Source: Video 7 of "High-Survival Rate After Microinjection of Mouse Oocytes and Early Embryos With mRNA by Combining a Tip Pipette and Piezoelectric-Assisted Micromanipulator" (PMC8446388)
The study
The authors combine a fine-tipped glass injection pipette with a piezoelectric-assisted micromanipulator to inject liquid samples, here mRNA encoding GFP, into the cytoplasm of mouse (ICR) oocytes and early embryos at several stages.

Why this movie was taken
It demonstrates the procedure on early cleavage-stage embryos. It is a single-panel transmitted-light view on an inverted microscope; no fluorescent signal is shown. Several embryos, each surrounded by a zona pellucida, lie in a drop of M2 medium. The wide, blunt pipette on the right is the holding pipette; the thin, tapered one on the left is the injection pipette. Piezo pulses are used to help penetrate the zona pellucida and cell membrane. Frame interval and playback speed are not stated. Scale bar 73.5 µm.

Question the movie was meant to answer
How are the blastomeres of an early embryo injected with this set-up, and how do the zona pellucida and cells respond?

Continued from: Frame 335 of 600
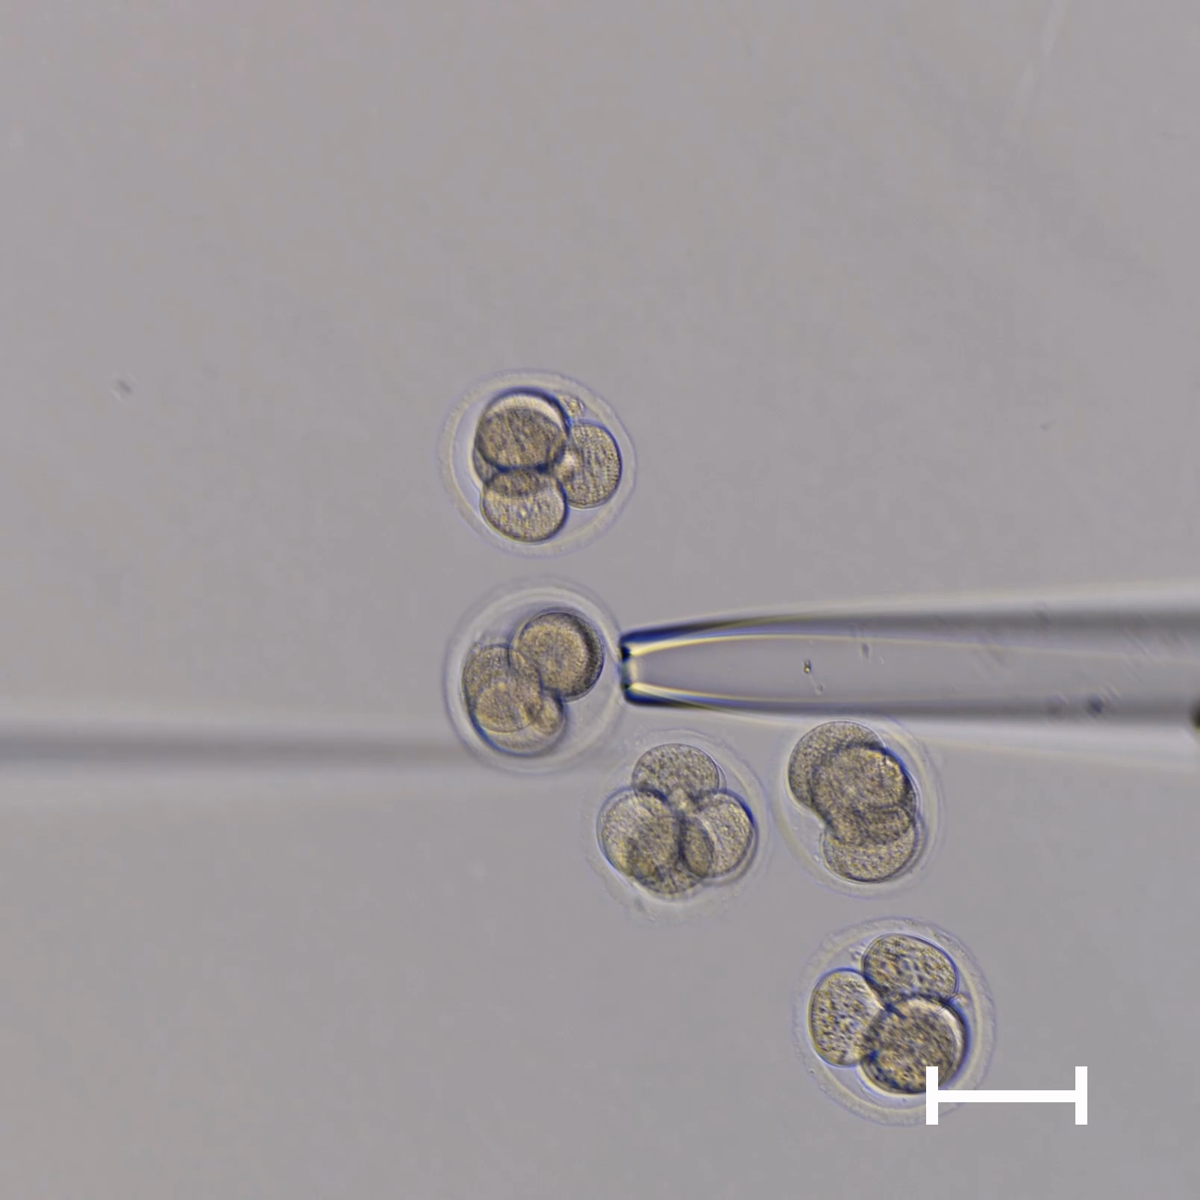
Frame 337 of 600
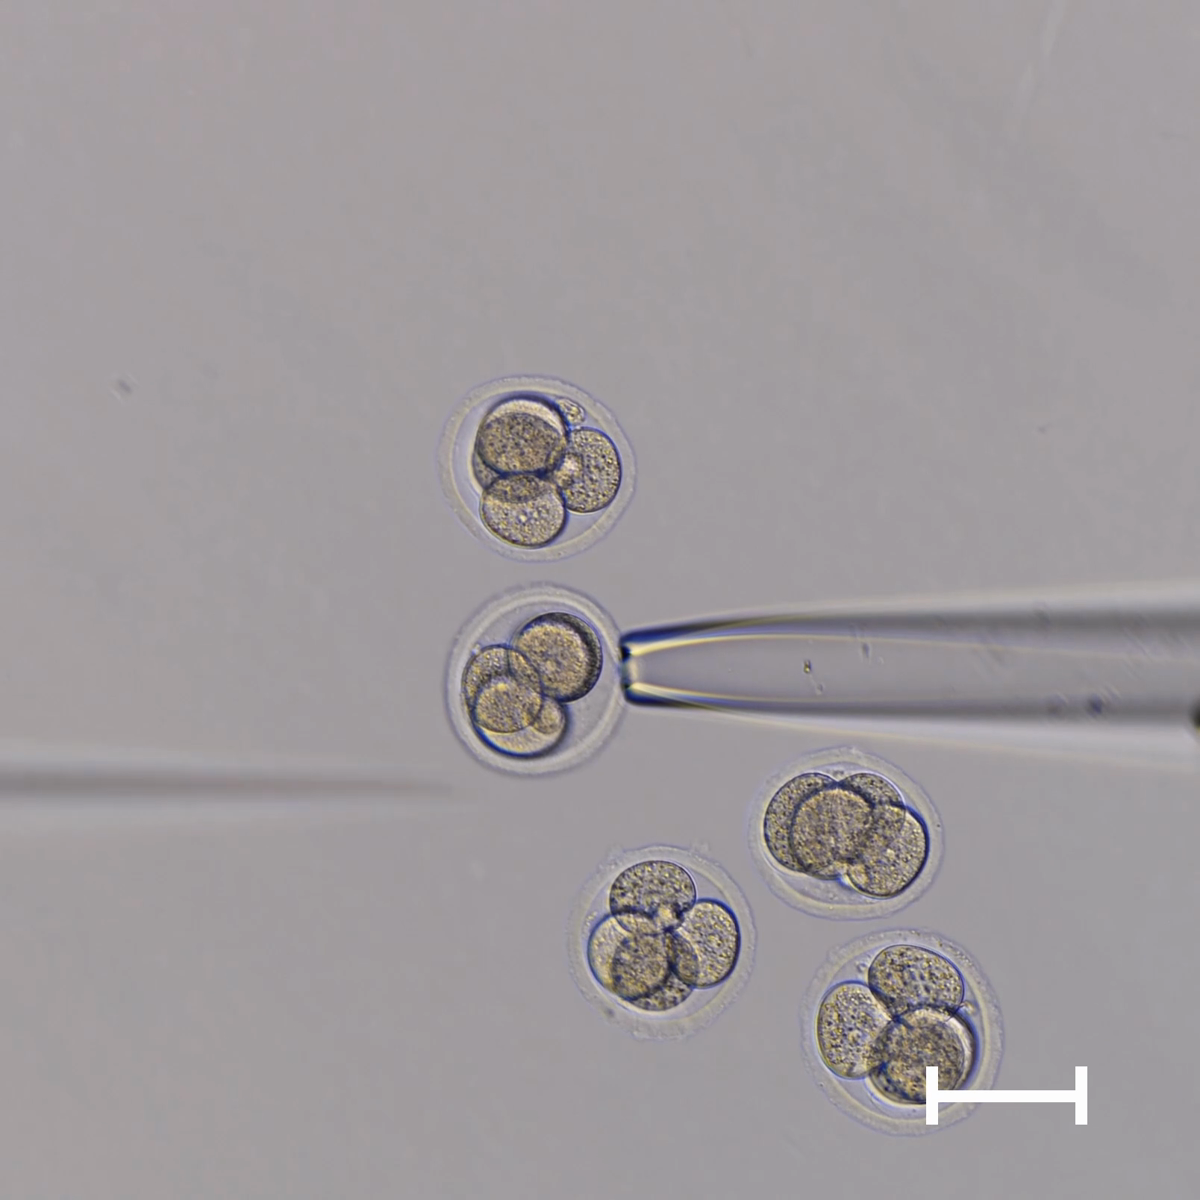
The third embryo has been cleared from beneath the fourth, and it takes the push as one body. It moved away from the holder with almost the same cell arrangement as the injection pipette swept down beside it, so it mostly slid without rolling. Its neighbour turned instead and now shows four overlapping blastomeres in a new view. Off-centre contact or a gradient in the dragged medium would probably turn an embryo this way.

The third embryo's zona stays round and no cytoplasm escapes, so any hole is too narrow to let a blastomere squeeze out under this brief load. Its four cells keep sharp borders and even granularity, again without signs of lysis.

The held embryo barely moved, consistent with gentle suction anchoring its zona. In sharper focus, it shows four blastomeres and a small body that is probably a polar body, supporting the 4-cell reading. The injection tip has returned beside its lower far side but remains outside the zona, so no puncture has begun.

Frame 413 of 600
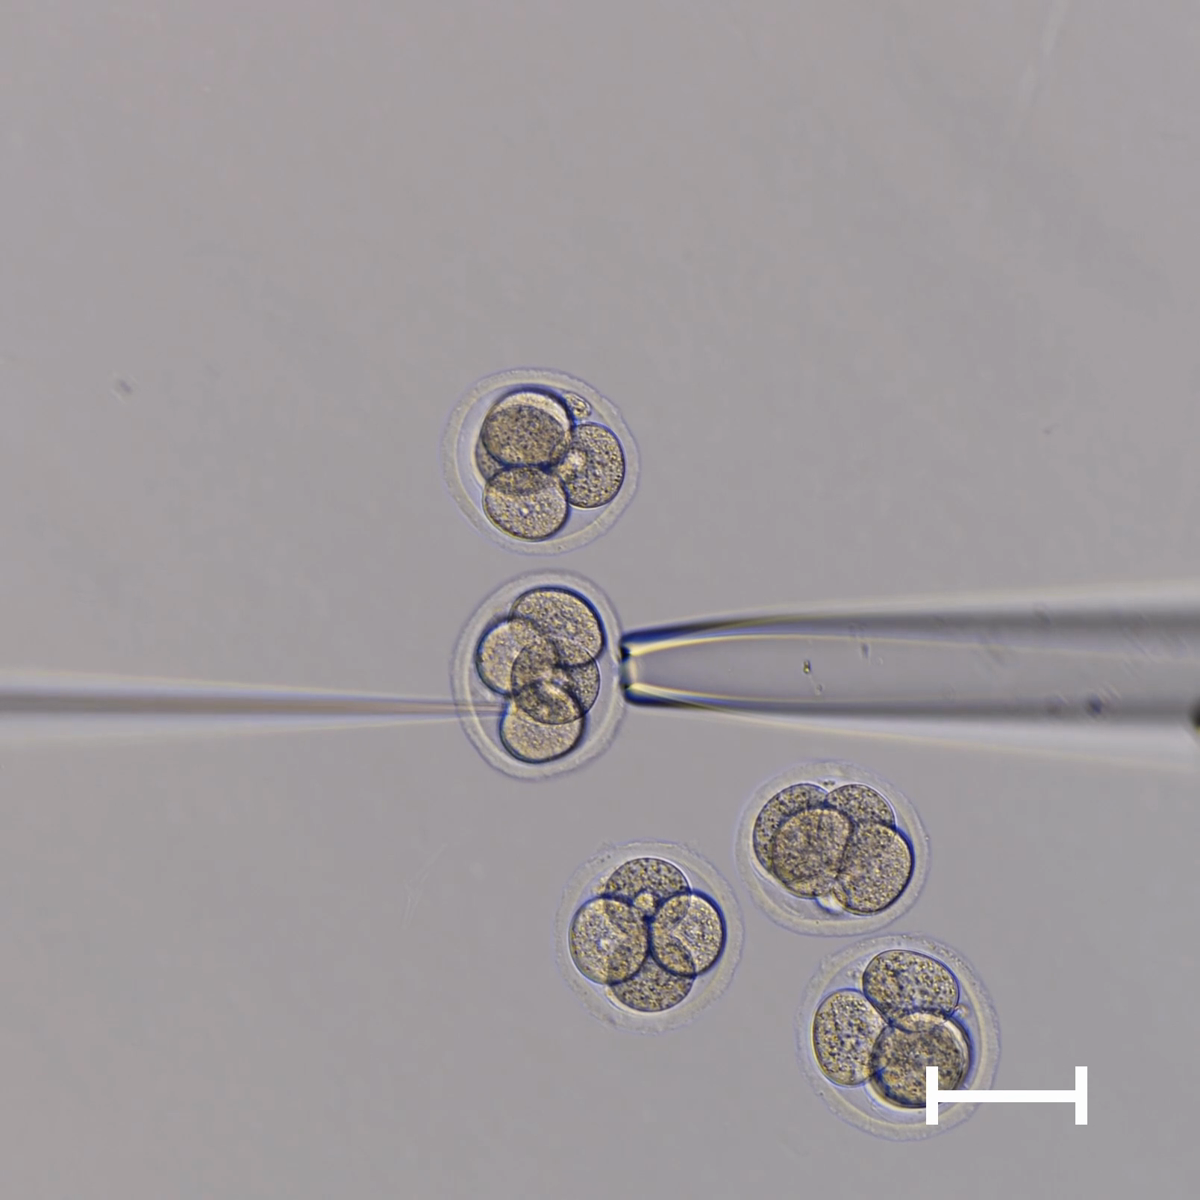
The fourth embryo has been rolled to expose one blastomere, its zona has probably been breached beside that cell, and the tip is now indenting it. While the injection pipette passed below and then above the embryo, its four blastomeres turned together within the shell. The earlier cluster has opened into an elongated view, with the lower cell now accessible from the side away from the holder. The zona looked oval before the tip reached it, so this shape probably reflects embryo orientation rather than compression by the injection.

The pipette then came into the embryo's focal plane and advanced slowly. Its tip has passed the zona without a deep dent, again suiting local piezo drilling, and a notch has formed where it meets the lower blastomere. That cell's near edge has been pushed about 6–7 µm inward, more than its far edge, so it is indented as well as displaced. A soft cortex would yield this way before its membrane breaks. The indentation is holding, so the membrane has probably not yet given way, and no swelling shows that fluid has entered.

The earlier-treated embryos remain granular and sharply bordered, without visible lysis.

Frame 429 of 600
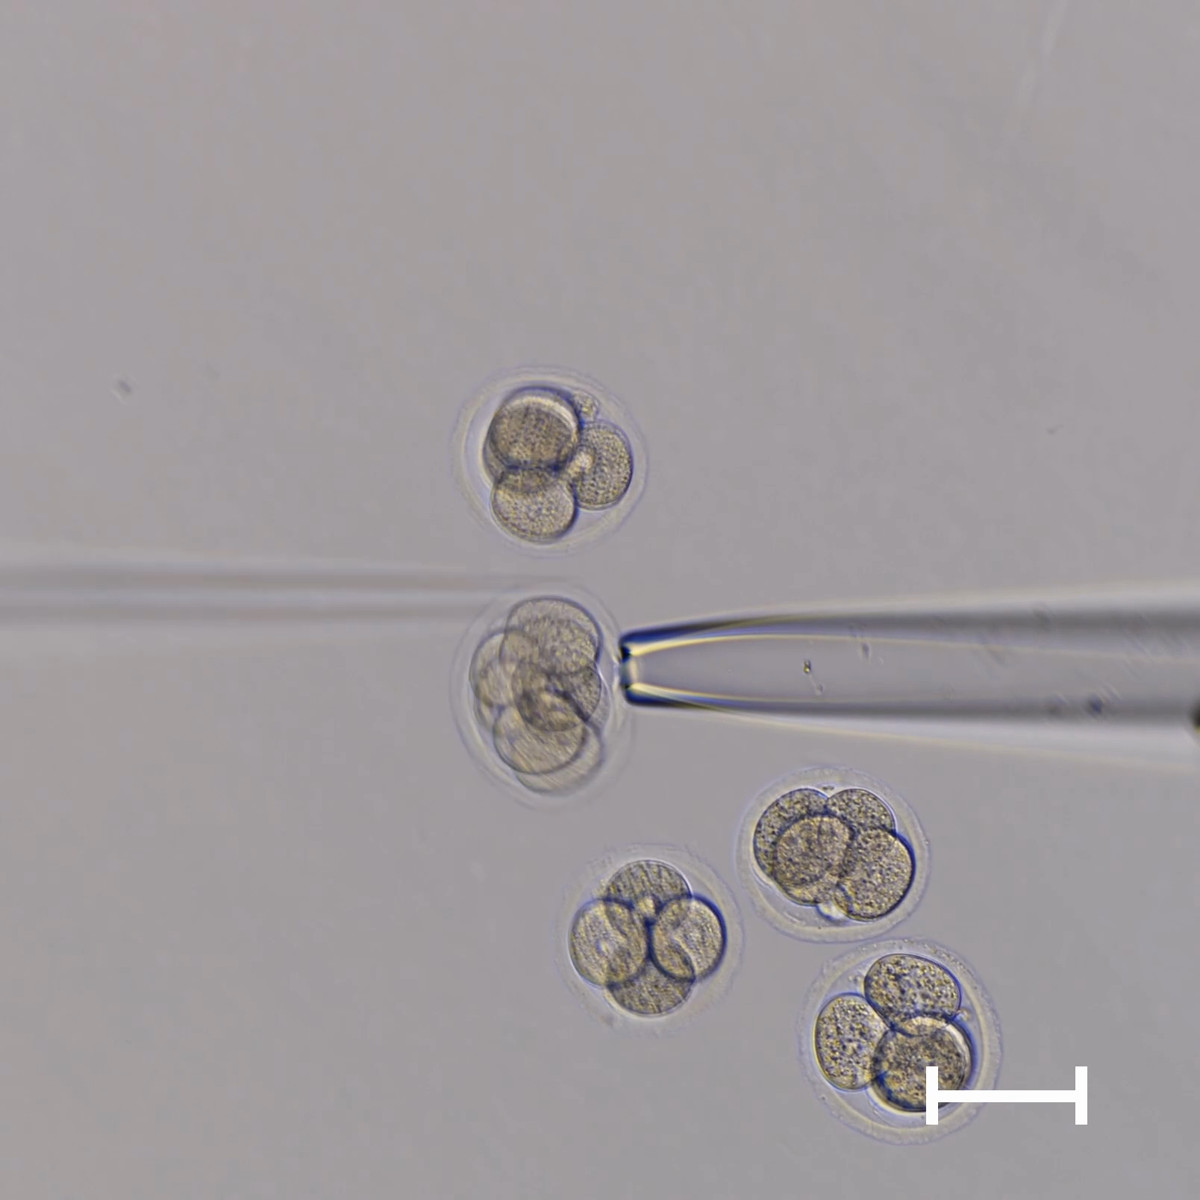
The fourth embryo's indented blastomere springs back during the dwell, so its membrane has probably been punctured, and the embryo is now being turned or moved aside without obvious damage. Within a few frames, while the pipette shaft was still in place, the cell's near edge moved about 3 µm back toward the pipette and its notch became shallower. Withdrawal followed, and the edge returned a little farther, almost to where it began. The recoil resembles that in the earlier embryos, but the cytoplasm shows no clear rearrangement here and the neighbouring cells shifted slightly too, so a small pull-back of the tip remains possible and liquid entry is less certain.

Before the next contact, the cell kept a smooth outline and granular cytoplasm, so any membrane wound was small or probably resealed. mRNA delivery remains unproven.

The pipette then rose along the outside of the zona to the upper side, and the embryo began to shift beside the holder. Its doubled outlines probably come from two positions blended during motion, not new blastomeres or division. The neighbours shifted slightly too, probably in dragged medium, and still show no visible lysis.

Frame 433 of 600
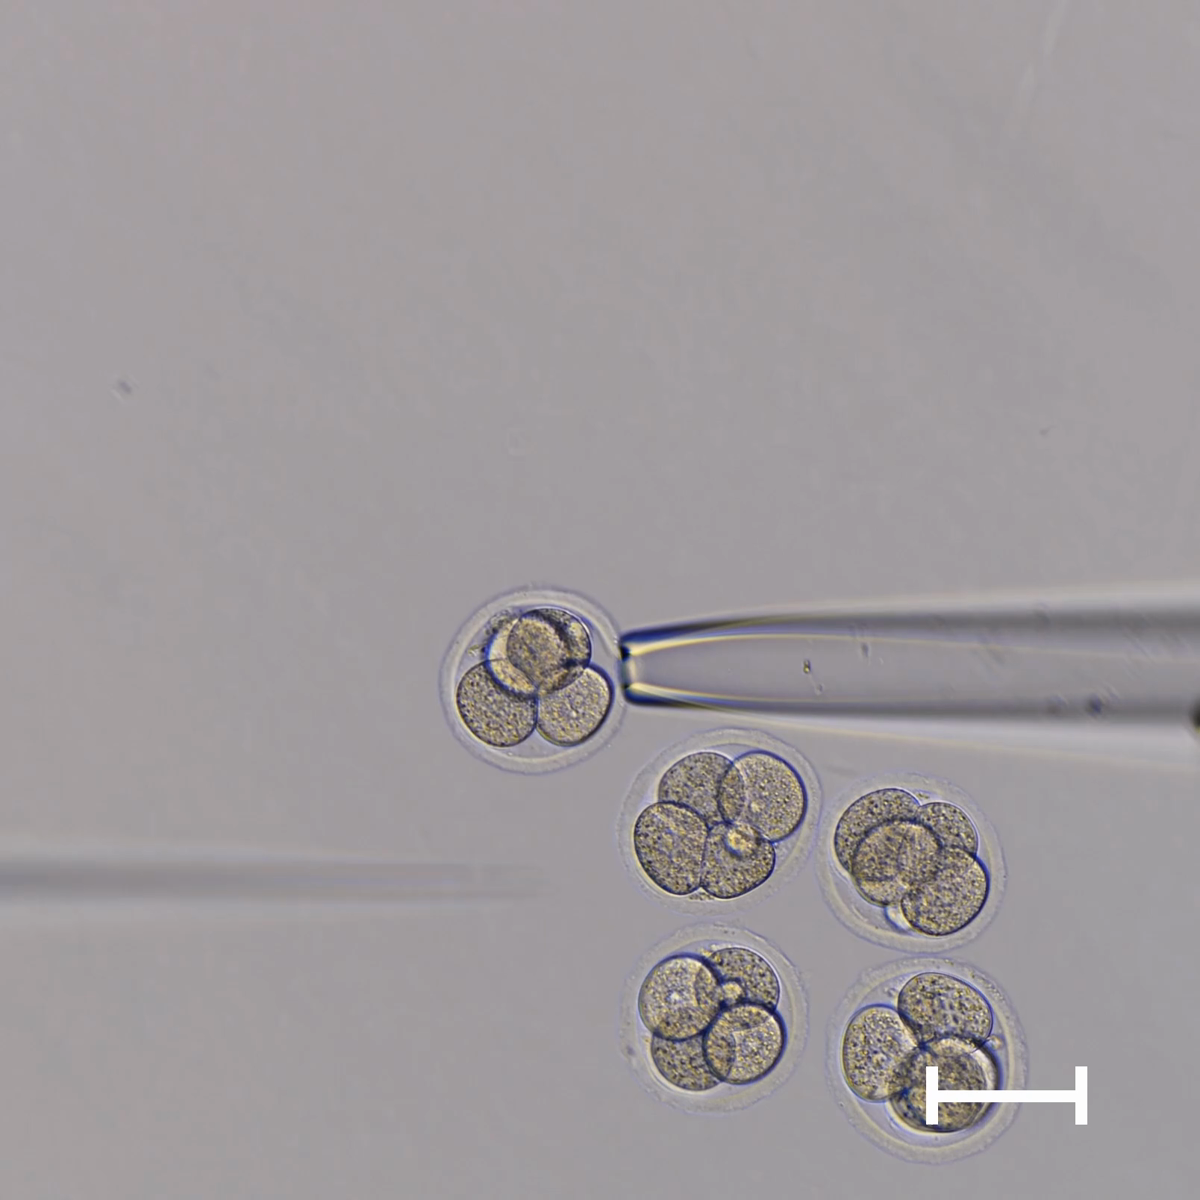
The fourth embryo has given up its place to a fifth, apparently the last untreated one here, and seems to have survived its injection attempt and this fast transfer. It slid away beneath the holder as the injection pipette swept down, then came to rest with four separate blastomeres and a probable polar body, confirming that its doubled outlines were motion. Its cells are smooth, evenly granular and unswollen, so the membrane that probably gave way has probably resealed; its evidence for liquid entry was weaker than in the second embryo, and delivery remains unproven.

The newcomer turned on its way in, bringing a fourth blastomere into view partly behind another, which supports the 4-cell stage. Its zona is undented and the injection tip lies well clear, so no puncture has begun. Its two lower cells are the least overlapped and would probably be the easiest to target.

Two earlier-treated neighbours moved farther than the third, one also turning, probably through contact and dragged medium. All three keep intact blastomeres inside round zonae.

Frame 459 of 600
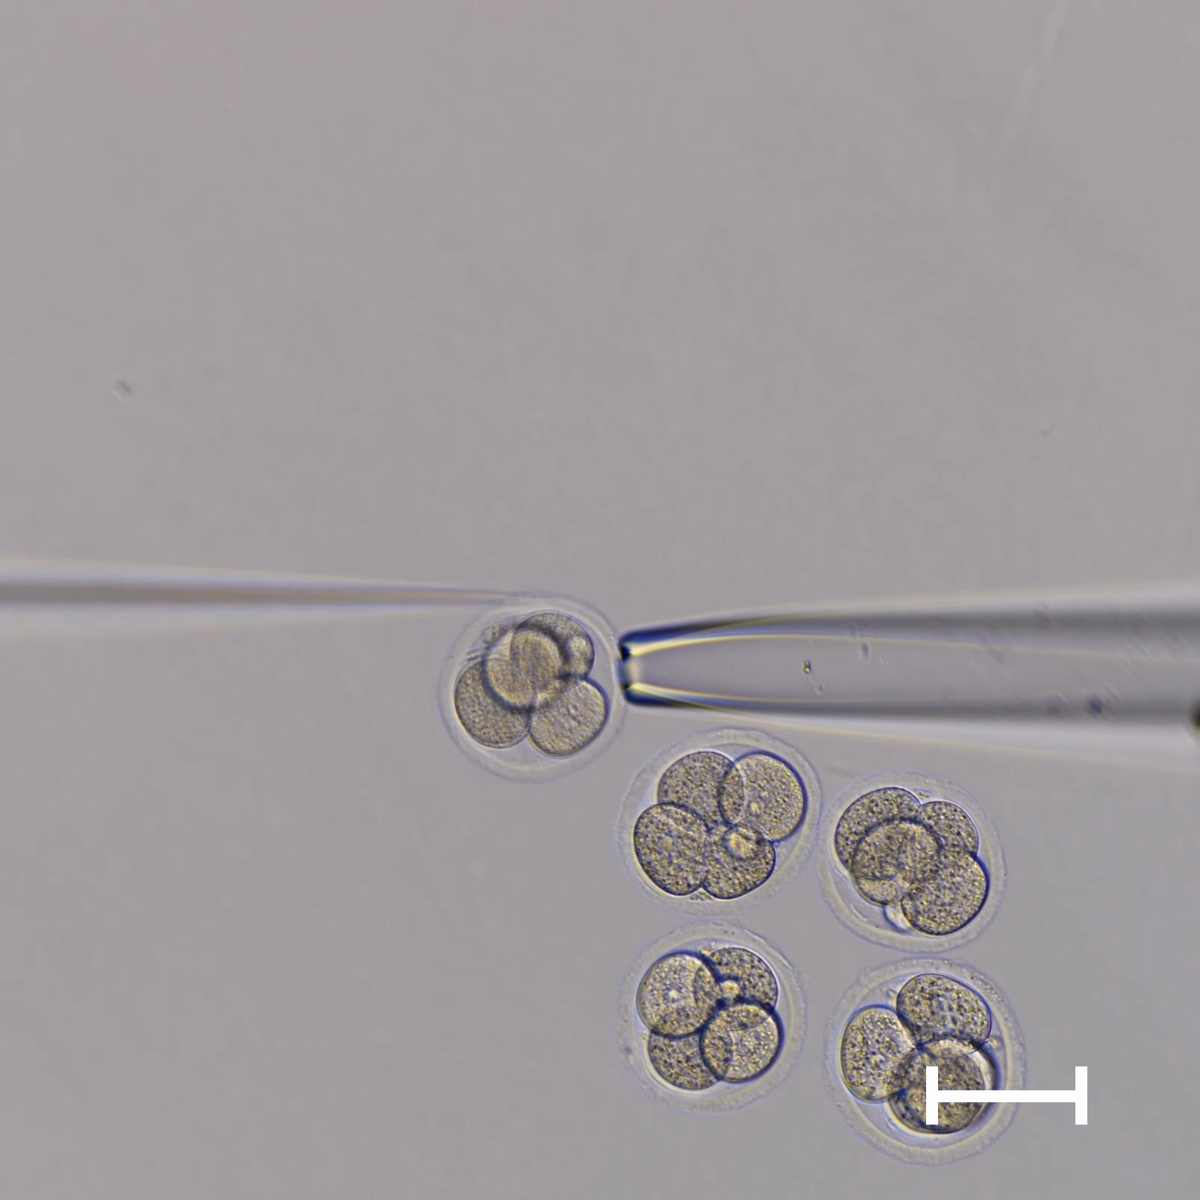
The fifth embryo is being turned in small steps and has probably not yet been injected, but one push shows how far its zona can bend. The injection pipette first presses the lower far side: the shell flattens against the two lower blastomeres and kinks just beyond the tip, and one of the cells is squeezed out of round. Within a frame or two of the tip drawing back, both shell and cells are round again. This is the elastic recovery expected of a glycoprotein shell around soft cells, and no tear is visible.

The pipette then returns along the upper side. The net change is a small tilt: the lower cell nearest the holder sits a little lower, and the upper cells still overlap. These contacts near the zona's edge, without a dwell over a cell, suit repositioning better than drilling.

At the latest contact the embryo has dropped slightly and its cell borders have softened, while its neighbours remain sharp and almost still. That points to direct contact moving or lifting this embryo, not a stage shift or cytoplasmic damage.

The four treated embryos keep granular, sharply bordered blastomeres without visible lysis; delivery remains unproven.

